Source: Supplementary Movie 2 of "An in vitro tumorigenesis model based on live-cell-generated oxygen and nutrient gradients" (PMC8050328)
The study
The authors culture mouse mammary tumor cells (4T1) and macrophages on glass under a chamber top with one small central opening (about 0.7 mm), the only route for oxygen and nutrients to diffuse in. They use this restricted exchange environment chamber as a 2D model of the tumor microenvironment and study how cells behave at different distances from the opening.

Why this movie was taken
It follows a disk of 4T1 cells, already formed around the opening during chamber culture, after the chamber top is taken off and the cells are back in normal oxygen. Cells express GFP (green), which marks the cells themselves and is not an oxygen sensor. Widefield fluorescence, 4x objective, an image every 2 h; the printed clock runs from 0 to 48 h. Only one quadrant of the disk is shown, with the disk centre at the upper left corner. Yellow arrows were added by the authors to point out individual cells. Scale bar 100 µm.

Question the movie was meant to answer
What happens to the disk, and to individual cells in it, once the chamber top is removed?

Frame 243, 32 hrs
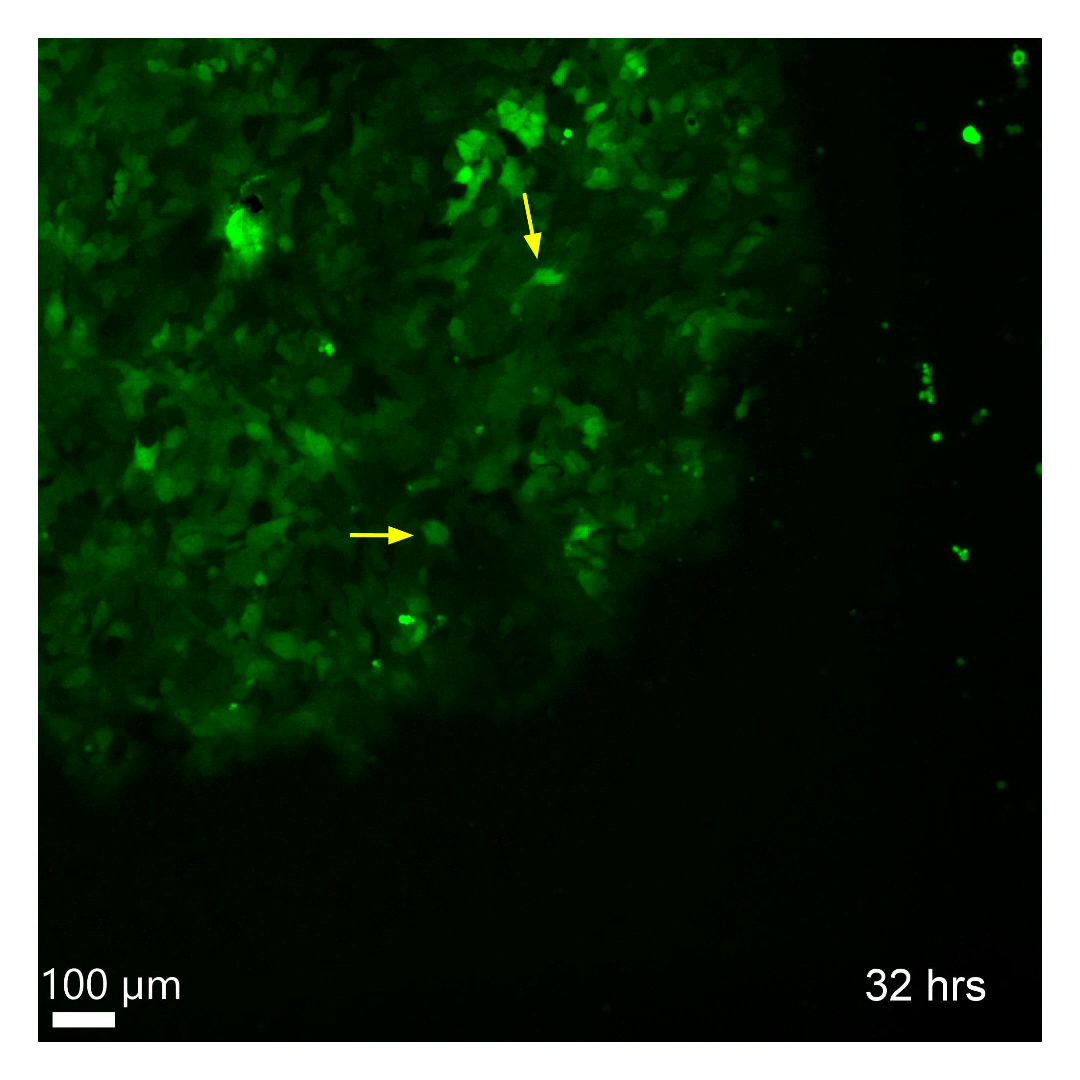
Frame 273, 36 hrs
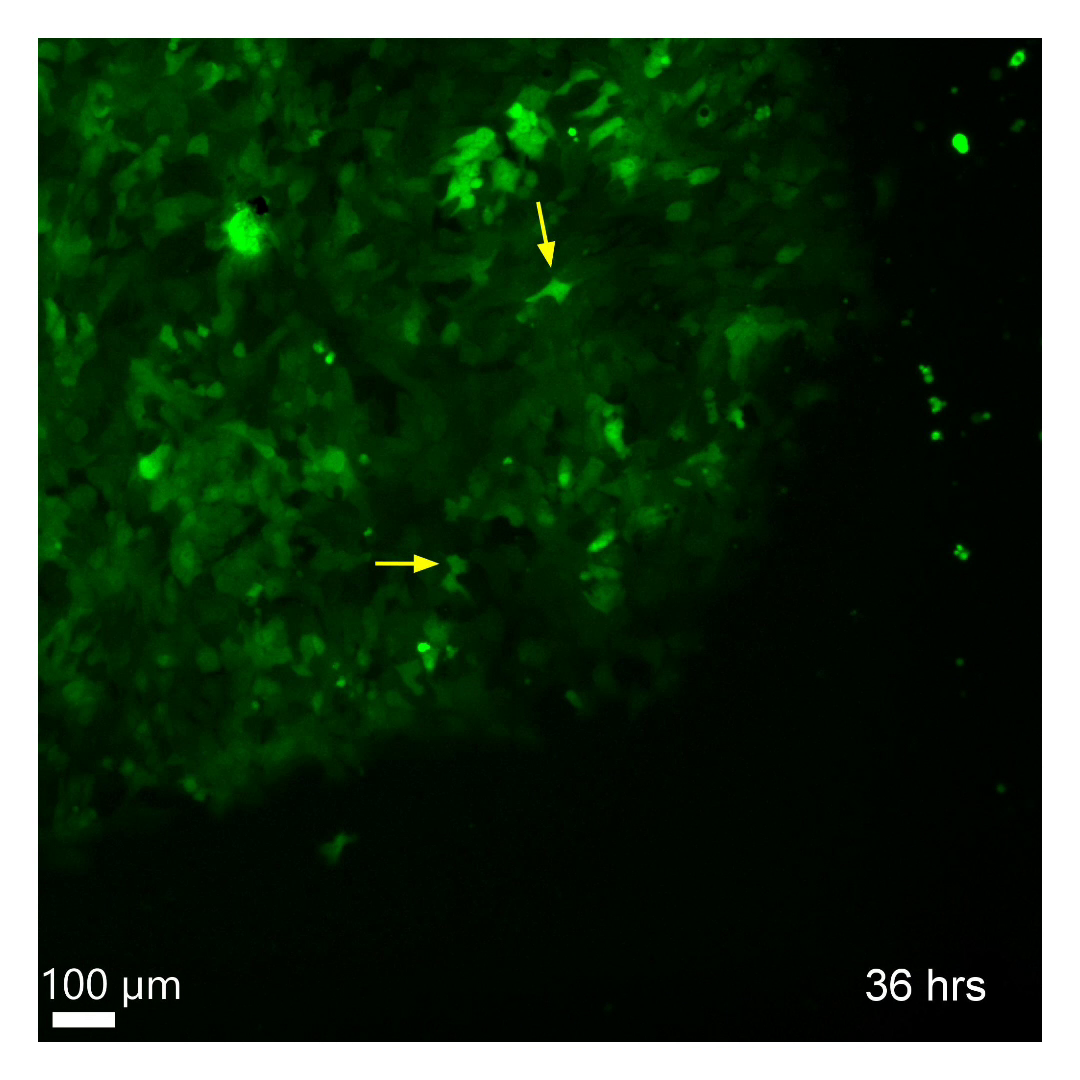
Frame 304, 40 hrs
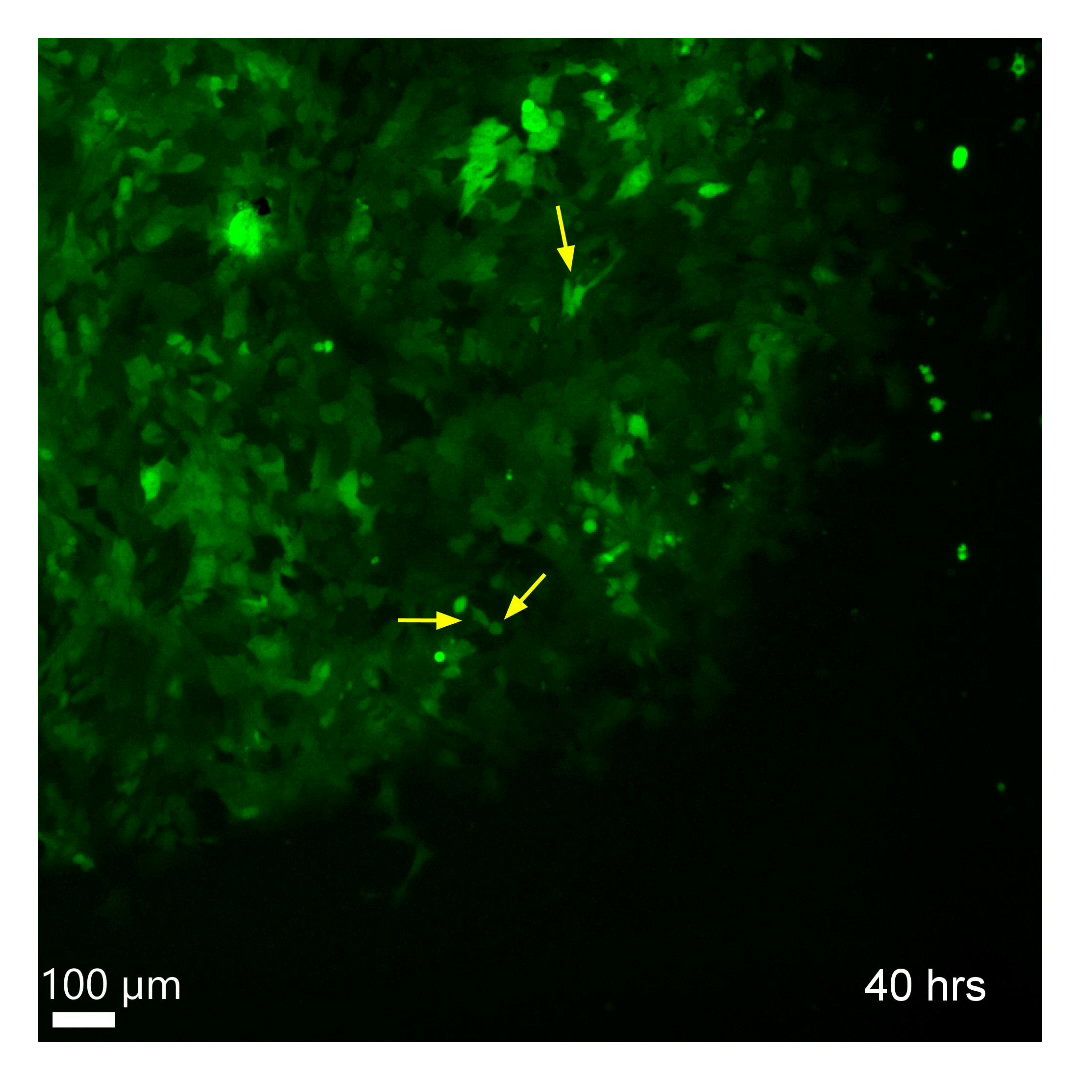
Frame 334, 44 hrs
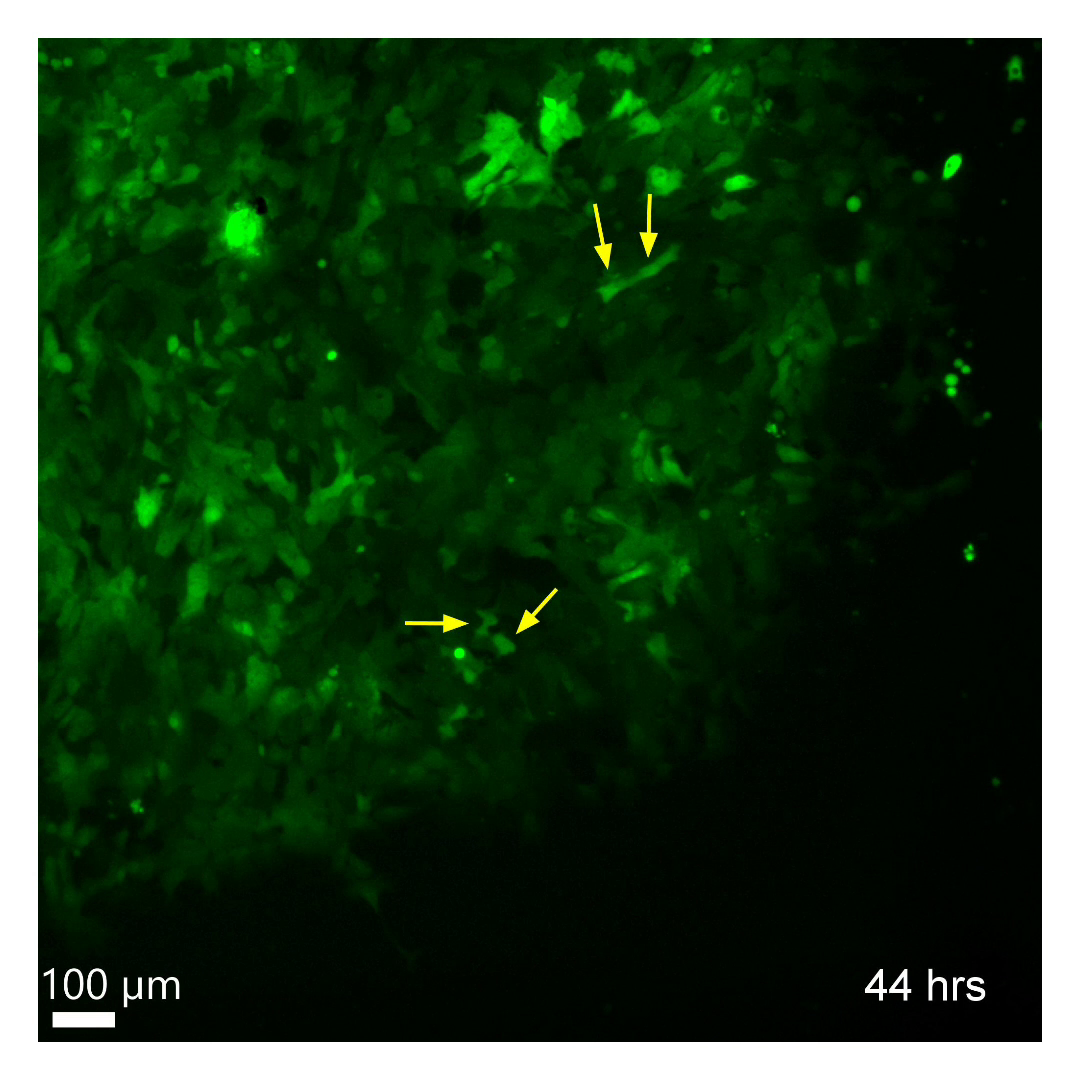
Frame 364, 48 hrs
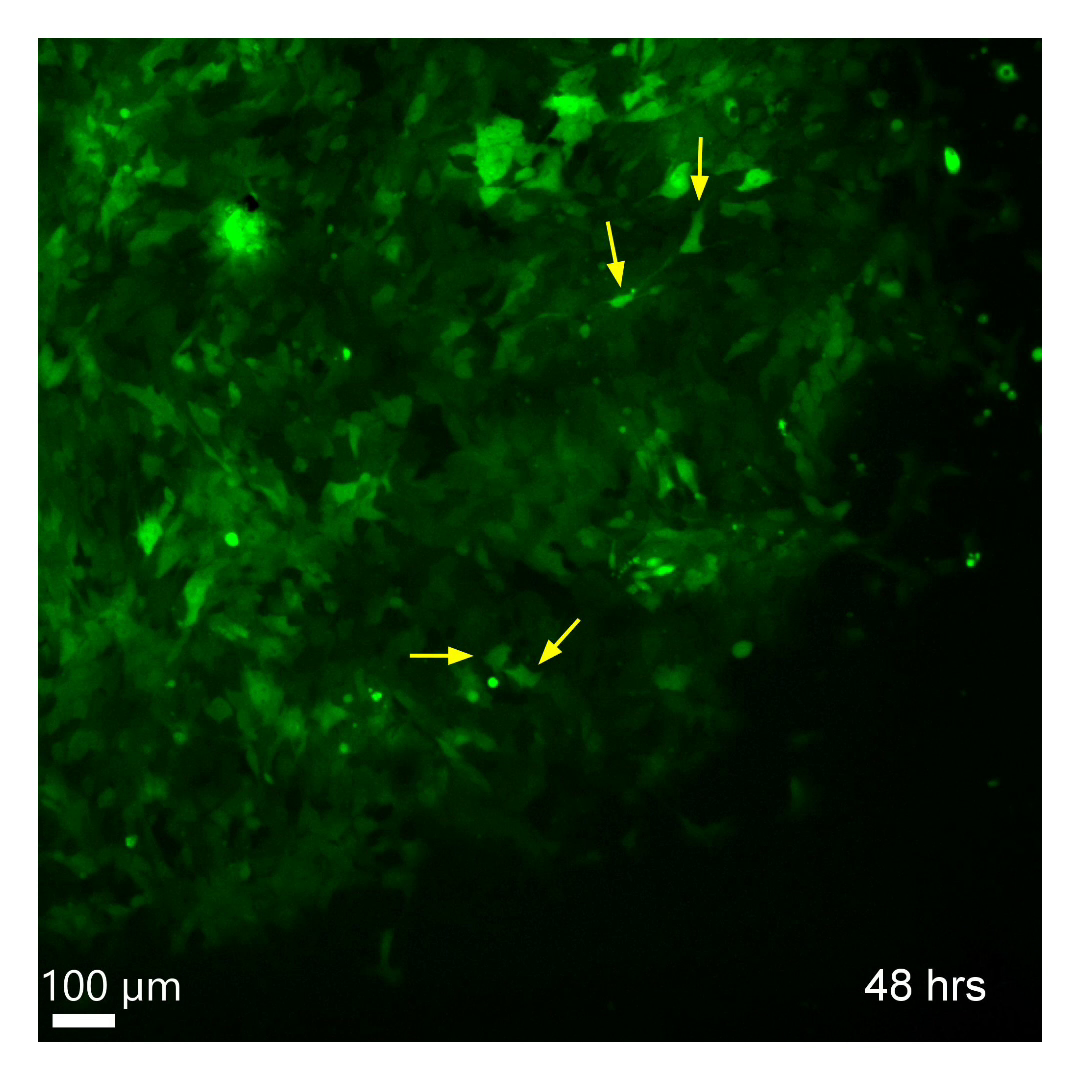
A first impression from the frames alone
Two distant tracked cells pair up within the same few hours, about 38 to 42 h after release, after no visible division earlier. Seen: each arrowed cell is followed as one body until 38 h. The lower becomes a dumbbell-like pair at 40 h. The upper rounds at 38 h with a process, shows two lobes at 40 h and is two bodies by 46 to 48 h. A third cell is a bright ball at 38 h. Inference: starved cells may have been held in a common cell cycle state and re-entered together after release, giving a late, partly synchronous division wave that follows migration. Nearly 40 h without division seems long for a fast-growing line such as 4T1. Two selected tracks cannot establish synchrony, and the authors may have chosen cells because they divided.

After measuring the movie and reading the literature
Marked tumour cells divide, but no shared wave
After a starved tumour-cell disk is given back oxygen, both of the two cells the authors marked for tracking do split in two late in the movie, but one looks double up to six hours earlier than claimed and the rest of the sheet gives no sign of a shared burst of divisions at 38 to 42 hours.

What cannot be tested comes first. There is no nuclear or cell-cycle marker, no never-starved disk and no second movie after top removal, so neither sister identity nor any effect of starvation on division timing can be established. Supplementary Fig. 6, which the paper cites for this experiment, was not available.

When the chamber top comes off, the starved 4T1 disk spreads and, the authors say, its cells divide. The first reader saw both arrowed cells pair up at about 38 to 42 h and asked whether starved cells had been held at one point of the cell cycle and released together.

The splitting is real in 2 of 2 arrowed cells. The upper rounds up at 38 h, is lobed at 40 h and is two bodies by 46 h; its GFP, 66.9 before, is shared as 42.8 and 34.5 after. The lower ends as two bodies holding 17.4 and 23.8 against 34.9 before. An unmarked cell is a ball at 38 h with two bright bodies in its place at 40 to 42 h. The shared timing, however, fits only one of the two arrowed cells. The lower is already waisted at 34 h, and at 40 h a bright ball lies beside it whose GFP, added to the dumbbell's, gives the earlier total. Two cells may have been there already.

Across the sheet I counted smooth round cells present in one image, with times hidden but after some exposure. Of 25 at 32 to 46 h, 7 fell in the two images at 38 to 40 h, as chance predicts; adding two known positives gives 9 of 27 (p = 0.38). A strong wave is not supported; a weak one cannot be excluded.

Such balls are fewer early, 3 up to 26 h against 29 later (p = 0.027). But the split was chosen afterwards, the difference is not significant by automatic scoring (p = 0.07) or inside the original disk (1 against 5, p = 0.22), and detection was poorer early. Many balls lack visible daughters. A late onset is possible, not shown. The arrowed cells gained more than twice their GFP before splitting, but texture width in the sheet rose only 6 to 22%, so they do not stand for the rest.

The legend says that the arrows mark 'migrating cells that divide', in answer to a reviewer. Hypoxia-induced reversible quiescence is known in other cells. The event is ordinary and already reported; the synchrony is unsupported.

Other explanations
1. Synchronous re-entry wave at 38-42 h. For: 2 balls at 38 h (upper cell, third cell). Against: 7 of 25 balls at 38-40 h, 9 of 27 with known positives added (p = 0.82, 0.38); lower cell looks double from 34 h. Likelihood 0.08.

2. Disk-wide late onset of division, about 28 h, then steady. For: eye-scored balls 3 against 29, corrected rate 0.5 against 1.8 per mm2 per image, p = 0.027; 2 against 30 if split at 24 h, p = 0.005 (a detection correction without the persistence filter). Both splits were chosen after seeing the data. Against: automatic scoring 9 against 47, p = 0.07; inside the 0 h footprint eye 1 against 5, p = 0.22, automatic 6 against 9, p = 0.61; outside it eye 2 against 24, p = 0.76; interior eye 0 against 27, p = 0.07; all candidates 50 against 107, p = 0.18. Injected-disc recovery was lower early (24 of 60 at 4 h, 39 of 60 at 40 h); late disk area is uncertain. Balls may be dying or loose cells: one near the lower cell persists from 40 to 48 h. Likelihood 0.25.

3. Pairs are neighbours, not sisters. For: no nuclear label; at 40 h a ball beside the lower cell confuses identity. Against: GFP conserved across splitting in 2 of 2; lower GFP rises only 22-25% when its second lobe appears at 34 h. Likelihood 0.07.

4. Release of crowding sets division timing. For: the sheet spreads about 2.3-fold by 36 h with tight masks (222k to 518k, 201k to 480k px); expansion after confinement changes cell-cycle activity in other epithelia. No test possible here. Likelihood as a contributor to any late rise 0.4.

5. Spreading or oxygen-dependent GFP recovery makes the cells look larger. For: raised by reviewer 3; the sheet as a whole shows little enlargement. Against as the only cause: lower outline, thresholded against its own peak, rose from 184 to 455 px, though spreading could do that.

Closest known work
PMC8050328 (source, opened by passages): same cells; states that they divide; no timing in the passages read.
PMC7998378 (nearest known, opened by passages): FUCCI tracking in RPE-1; hypoxia lengthens the cycle from 19.94 to 36.97 h and leaves many cells non-cycling in reversible G1 quiescence, with markers persisting after short reoxygenation. Same: hypoxia holds cells out of cycle. Differs: cell type, uniform hypoxia, no expanding disk.
PMC2033531 (opened, first 12,000 characters): NHIK 3025 cells arrest in late G1 in extreme hypoxia; after reoxygenation of cells held in G2, next S-phase entry is delayed by several hours. Differs: synchronised cells, flow cytometry, hours rather than a day or more.
PMC13494834 (opened by passages): epithelial monolayers released from confinement. Differs: no oxygen limitation.
PMC13490736 (abstract only): anoxic killifish cells enter S phase rapidly on reoxygenation, a contrary timing.
What is left as new: only an unproven hint that divisions in the expanding 4T1 disk are rarer in the first day.

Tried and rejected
First blob detector and loose template detector: dominated by debris and irregular cells; not used for rates. Disk masks in checks filled the field late; the a check mask also probably leaks from 34 h, and with rising background (1 to 5) the disk area at 40-48 h could not be measured at any of four thresholds, so my earlier 'area triples' is withdrawn. Persistence filtering removed the third ball, a known positive, so the count misses some mitoses. Total disk GFP was rejected as a proliferation measure. The single-body GFP drop in a check was replaced by summing both bodies. Sheet-wide cell enlargement was tested by texture autocorrelation and was small (inner 6.4 to 7.8 px, lower inner 6.6 to 7.0, mid 6.4 to 7.1); this measure was not calibrated against a known enlargement, and spreading or focus could affect it. Movie 1 rejected as a control. No 4T1 doubling time was found, so 'too long for 4T1' is not tested.

